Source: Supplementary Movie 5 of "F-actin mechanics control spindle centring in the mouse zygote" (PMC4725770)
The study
The authors fertilise mouse oocytes in vitro, inject RNAs or add drugs, film the one-cell embryos live, and ask how the male and female pronuclei, and later the spindle, are positioned in a cell that lacks true centrosomes.

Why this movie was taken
It is the perturbed counterpart of a control movie filmed in the same way. The embryo expresses Myosin-Vb tail, a dominant-negative construct against the F-actin motor Myosin-Vb. It is filmed at the Pronucleus stage, the period when pronuclei normally migrate. Single panel, transmitted light, one Z-plane; no fluorescent marker is shown, so the contrast comes from the cell's own texture. One frame every 300 ms, 160 frames, so about 48 s if played without gaps. No clock or scale bar is visible. The methods say transmitted-light images were computationally realigned before flow analysis (STICS), which may explain the slight frame shift and dark edge strips.

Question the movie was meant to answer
What motion, if any, does the cytoplasm show when Myosin-Vb is perturbed?

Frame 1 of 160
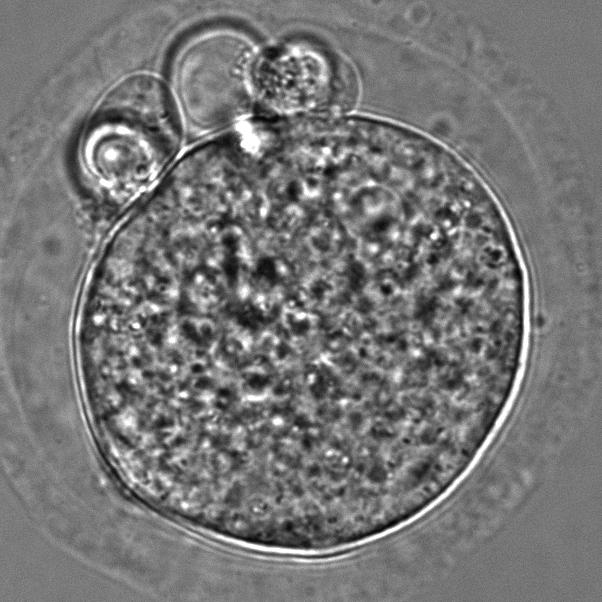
This is a one-cell mouse embryo inside its zona pellucida, with rounded polar bodies pressed against its surface. There appear to be three bodies, so the first polar body has probably divided or fragmented. The cytoplasm is packed with organelles and vesicles whose refractive differences give the mottled texture, a natural tracer for motion. A faint ring enclosing a dark body, in the half of the cell near the polar bodies, is probably a pronucleus with a nucleolus precursor; I cannot identify a second with confidence in this plane.

After fertilisation, the two pronuclei normally move inward from the periphery without true centrosomes to organise the transport. Mouse oocytes contain a cytoplasmic F-actin mesh, and work on them shows that Myosin-Vb on Rab11a-positive vesicles drives vesicle movement and network dynamics. The tail construct lacks the motor head, so it should occupy cargo sites without pulling on actin. The experiment asks whether this motor agitates the zygote's cytoplasm in a way that could help move pronuclei.

At this moment the cell looks intact: its outline is smooth, and granules fill the interior without obvious clearing or gross clumping. The perturbation has therefore not visibly disrupted cell architecture, but one still frame cannot show whether the cytoplasm is moving.

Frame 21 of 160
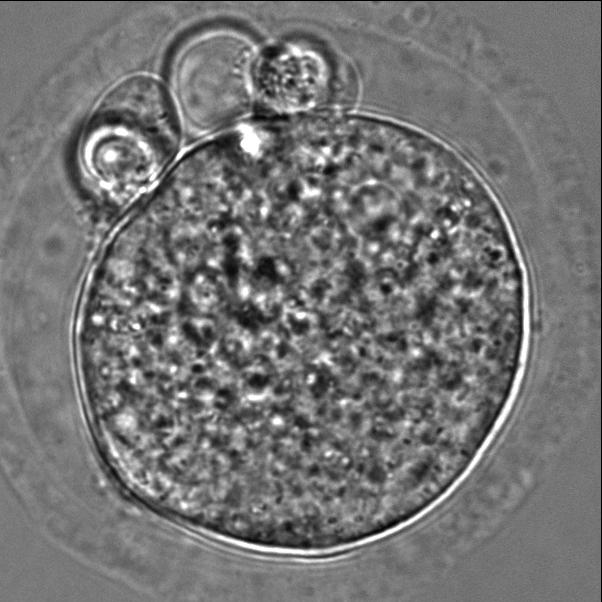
The cytoplasm stays almost stationary over these 6 s, with no coherent flow across the cell. Most large granules and dark clusters keep the same neighbours, moving only about 0.1 µm, and the probable pronucleus keeps its dark nucleolus-like body in place. A few small granules shift or change contrast, for example in the cell centre, so the cytoplasm is not frozen. These changes are local, and they could be thermal jitter, residual motor activity or movement through the focal plane.

Realignment can cancel drift of the whole cell, but it should not hide granules streaming past one another. A small particle drifts several micrometres in the perivitelline fluid over the same interval, so faster motion would be detectable.

The stillness fits vesicles that no longer pull on actin because the tail occupies their Myosin-Vb sites. In the study's control movie, filmed at the same rate, patches of cytoplasm jostle by about 0.17 µm in 1.5 s, against about 0.03 µm in this embryo. The control motion is also local and undirected, so what seems to be missing here is stirring, not a stream. One embryo of each kind cannot prove the cause, and slow flow could still emerge over a longer interval.

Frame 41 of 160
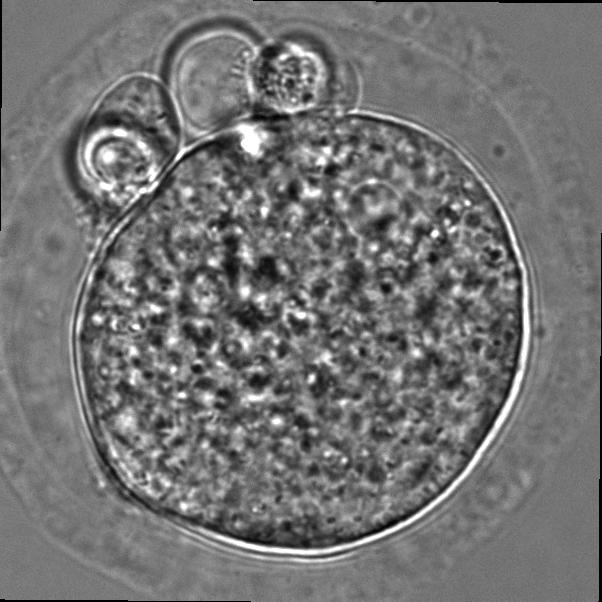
The cytoplasm remains mechanically quiet for another 6 s: the dark clusters near the cell centre and the vesicles around them keep their arrangement, and no stream or swirl develops. Small granules still flicker and shift locally, but these displacements do not add up to transport. This is what I would expect of organelles caged in a crowded, probably elastic cytoplasm with little active driving, although such images cannot separate thermal jitter from weak motor activity.

The granular polar body or fragment offers a useful comparison, because its fine granules appear to rearrange while its outline stays put. They probably diffuse in a more fluid, perhaps degenerating interior, so the zygote's stillness is not simply a failure to resolve granule motion.

The probable pronucleus also stays in place, but that says little about migration, which normally takes hours. The informative result here is the lack of sustained vesicle movement, still consistent with blocked Myosin-Vb.

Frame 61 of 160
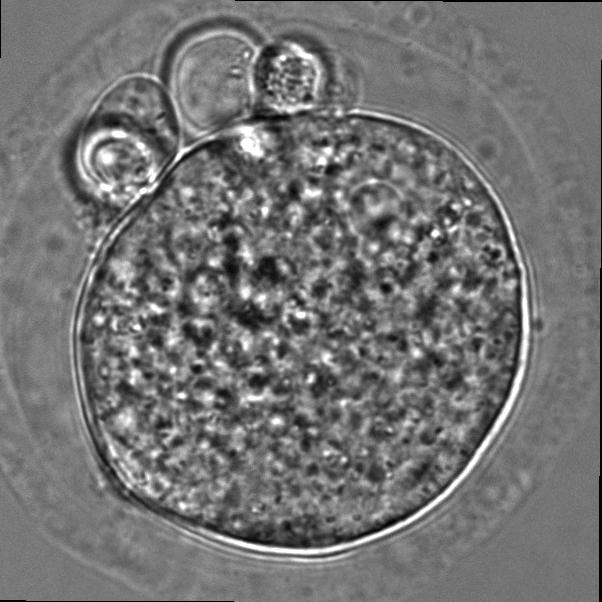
The cytoplasm still behaves as a nearly immobile granule network, and small movements are not building into transport. The dark clusters near the cell centre and the vesicles around them shift by only about 0.1 µm in 6 s, so any steady flow carrying them is slower than roughly 0.02 µm/s. Over the same time, patches of the control embryo's cytoplasm move at least 0.3 µm.

Too little motor force to move granules through a crowded actin mesh would explain this, as expected if Myosin-Vb is blocked, but a damaged or energy-depleted zygote could look equally still. The intact outline argues against gross damage only.

The clearest changes are at the polar body end. The bright aggregate beneath the polar bodies separates into a cap against the cortex and a compact granule below it, without leaving its site. In the granular polar body, fine granules keep rearranging and the dark crescent toward its neighbour widens, so the granular mass looks narrower. The thin envelope around that body fades at the same time, so it may be rolling or leaving the focal plane, and the narrowing need not be true shrinkage.

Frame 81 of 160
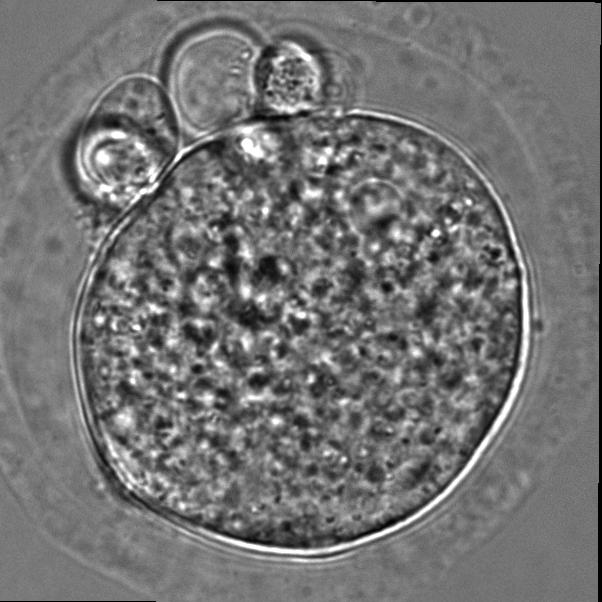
The cytoplasm stays nearly still, and its local rearrangements add up to no stream. The clearest one is in the bright aggregate beneath the polar bodies, whose lobes shift and spread slightly sideways along the cortex while the aggregate itself stays in place. This does not spread to neighbouring granules, so it looks like an independent fluctuation, thermal or weakly motor-driven.

The whole zygote, however, is slowly changing shape. Since the start, the cortex nearest the probable pronucleus has moved outward by about 0.7 µm while the flanks have drawn in slightly, and the interior has stretched by about 1% along the same axis. Because cytoplasm and cortex deform together, the interior is not sliding beneath the cortex, and the dark clusters and pronucleus keep almost the same distance from the cell edge. Slow relaxation of cortical tension, or a slight roll of the cell in the image plane, could produce this; neither would need Myosin-Vb.

No contraction wave crosses the cortex. The lack of stirring remains consistent with Myosin-Vb inhibition, because the control cytoplasm jostles much more while its outline hardly changes.

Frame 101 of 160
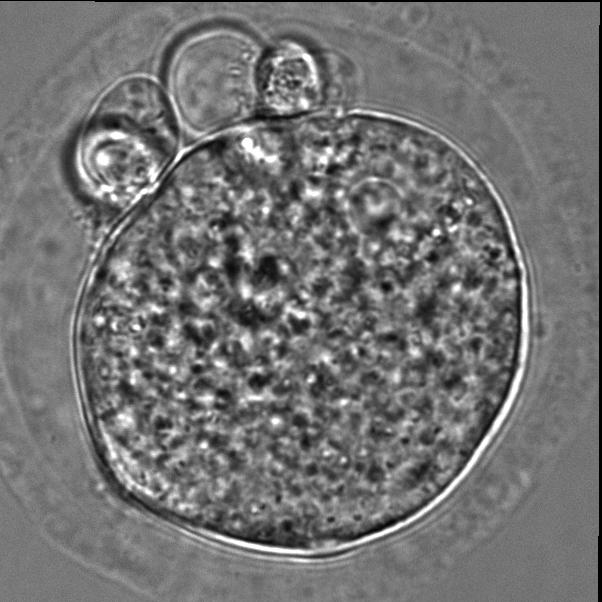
The cytoplasm remains almost still. About 30 s into the recording, local displacements still have not grown into transport: the dark clusters near the cell centre, their surrounding vesicles and the probable pronucleus with its dark body move only about 0.1 µm in this interval. Much of that belongs to the continuing slow stretch of the whole cell toward the pronuclear side.

The bright aggregate beneath the polar bodies tests local transport best. Its main granule stays anchored while the adjoining lobe changes shape and a new bright lobe appears on its inward side, so it is reshaping in place or tilting through the focal plane, not being carried along the cortex.

The granular polar body keeps rearranging its fine contents, more than in any earlier interval, while its outline stays nearly put. Its interior therefore still looks more fluid than the zygote's, unless the body is rolling through the focal plane. Persistent stillness would be expected if vesicles cannot pull on actin through Myosin-Vb, although flow much slower than these landmarks can reveal is not excluded.

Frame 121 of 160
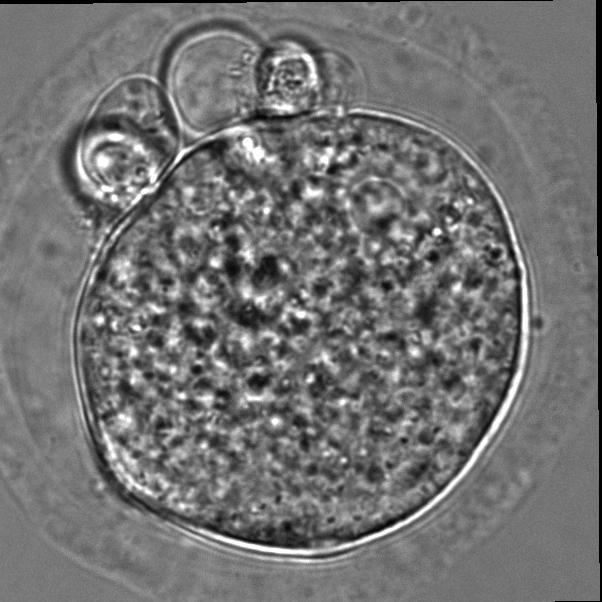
The cytoplasm still shows no stream at about 36 s, but the whole cell continues to deform in one direction. The cortex nearest the probable pronucleus moves outward by another 0.2 µm, to about 1 µm since the start, and the interior stretches with it along the same axis by nearly 2% in all. The dark clusters, the large vesicles and the pronucleus with its dark body are carried along by about 0.1 µm and keep their neighbours. This is a slow change of cell shape, not cytoplasm circulating inside a fixed cortex.

In the bright aggregate beneath the polar bodies, the inward lobe that had spread along the cortex is now narrower and closer to the main granule, which has stayed put. Fine granular material becomes visible on its other side. Tilting or movement through the focal plane explains this better than a current, which would carry the whole group one way.

Fine granules flicker between the landmarks. This fits weak active driving, as expected if Myosin-Vb tail stops vesicles from pulling on actin. High viscosity, or trapping in the actin mesh, could also keep large organelles nearly still for this long.

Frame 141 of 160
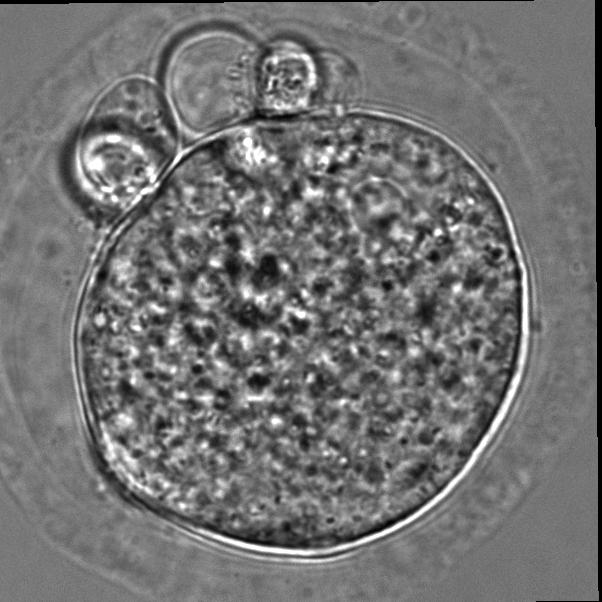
The zygote's cytoplasm still carries no visible current at about 42 s: the dark clusters, the large vesicles around them and the probable pronucleus move by less than 0.1 µm, and the slow change of cell shape has nearly paused. The bright aggregate beneath the polar bodies breaks up from two compact lobes into several finer bright points without leaving its site, beside a granular patch that grows more distinct. Its granules are therefore shifting or tilting relative to one another, with no sign of transport along the cortex.

The polar body on the flank gives a sharper comparison. A bright granule inside its round, vacuole-like compartment drifts toward the outer edge by about 1 µm, while the compartment itself shifts only about 0.2 µm. Diffusion in a fluid-filled compartment could explain this, as could slow rotation of the contents. Zygote landmarks move more than ten times less in the same time, so their stillness is real at this resolution. It fits weak driving with Myosin-Vb blocked. Different material properties could also explain the contrast, so the polar body cannot replace the control embryo.

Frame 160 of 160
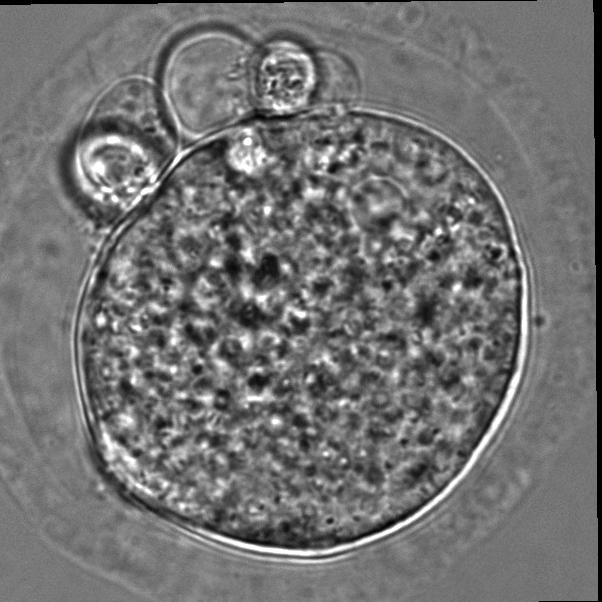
The cytoplasm ends the recording almost as it began, without a visible current. The dark clusters, large vesicles and probable pronucleus keep their neighbours through these last 6 s. Over 48 s, landmarks have shifted by about 0.3-0.9 µm, below roughly 0.02 µm/s. Most of that is one slow deformation of the whole cell, about 2% longer along the axis through the pronucleus, with the nearby cortex about 1 µm farther out. The pronucleus moved with this cortex, so its shift is not migration inward.

The bright aggregate beneath the polar bodies is the exception: within about 2 s its granules regroup into a rounded cluster, which then holds its outline and position. Its earlier break-up was therefore not dispersal. It may be a bounded compartment with mobile contents, such as a vacuole, or a fragment overlying the cell, so I would no longer use it as a tracer of cortical flow.

The movie shows weak local fluctuation without streaming. The control embryo stirs its cytoplasm about six times more over the same short times, so loss of Myosin-Vb pulling on actin is the likely cause. One embryo of each kind cannot establish it, and 48 s cannot test pronuclear migration.

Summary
In mouse oocytes, Myosin-Vb moves Rab11a vesicles and drives the dynamics of a cytoplasmic actin network; blocking it leaves that network static and reduces granule movement [PMC5187413]. The zygote may use similar activity to agitate its cytoplasm. Here the headless tail should occupy cargo sites without pulling on actin.

From 0 to 48 s, the zygote's cytoplasm changed locally without streaming. Dark clusters, large vesicles and the probable pronucleus kept their neighbours, while the fine texture between them changed. The remaining jitter grew slowly with time and reached no clear plateau, so it fits slow diffusion in a viscous interior at least as well as tight caging. The whole cell also slowly changed shape, and its interior deformed with it. The bright aggregate beneath the polar bodies rearranged from about 15 s and ended as a rounded cluster, perhaps a compartment with mobile contents. No contraction wave crossed the cortex. Material in the polar bodies was more mobile than the zygote's own landmarks.

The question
With Myosin-Vb perturbed, the cytoplasm shows very small local movements and no stream or swirl. Apart from the shape change, patches of cytoplasm moved about 0.03 µm in 1.5 s and 0.05 µm in 6 s. In the study's control movie at the same stage and frame rate, the same measure gave about 0.17 and 0.34 µm. After 6 s the middle-scale texture was still 93% correlated here, but only 42% in the control. The control motion was also local, with almost no shared direction between neighbouring regions. What is reduced is therefore random stirring, not a directed flow. These distances use the control's scale bar, assuming equal magnification because both cells appear equally wide, about 72 µm.

The only coherent motion is the shape change, which carried landmarks by 0.3-0.9 µm in 48 s, below about 0.02 µm/s. The comparison supports Myosin-Vb as a driver of cytoplasmic stirring, but it rests on one embryo of each kind, with different optical contrast. It cannot test pronuclear migration. In another study, zygotes with dominant-negative Rab11a still moved their pronuclei inward, although the first, fast phase was slower [PMC7864974], so loss of vesicle activity need not abolish migration.

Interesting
First, the zygote lengthens by about 2% along the axis through the probable pronucleus, and the cortex beside the pronucleus moves outward by about 1 µm, while the control outline hardly changes. I am confident of the change, because outline and interior give the same axis. Relaxing cortical tension or a slight roll of the cell could cause it. Z-stacks with a membrane dye, in several embryos of each kind, would separate these.

Second, the granular polar body's contents narrow from about 12 to 8-9 µm, beside a clear compartment inside a thin envelope. The envelope loses its contrast over the same period, which makes rolling or a focal change at least as likely as compaction during degeneration. Z-stacks with membrane and viability dyes would tell.

Third, the bright aggregate beneath the polar bodies changes from two lobes to a rounded granular cluster. It could be a vacuole, a cortical organelle cluster or an overlying fragment. The change is clear, but its identity and even its location inside the zygote are uncertain. Membrane and lysosome dyes in three dimensions would test this.

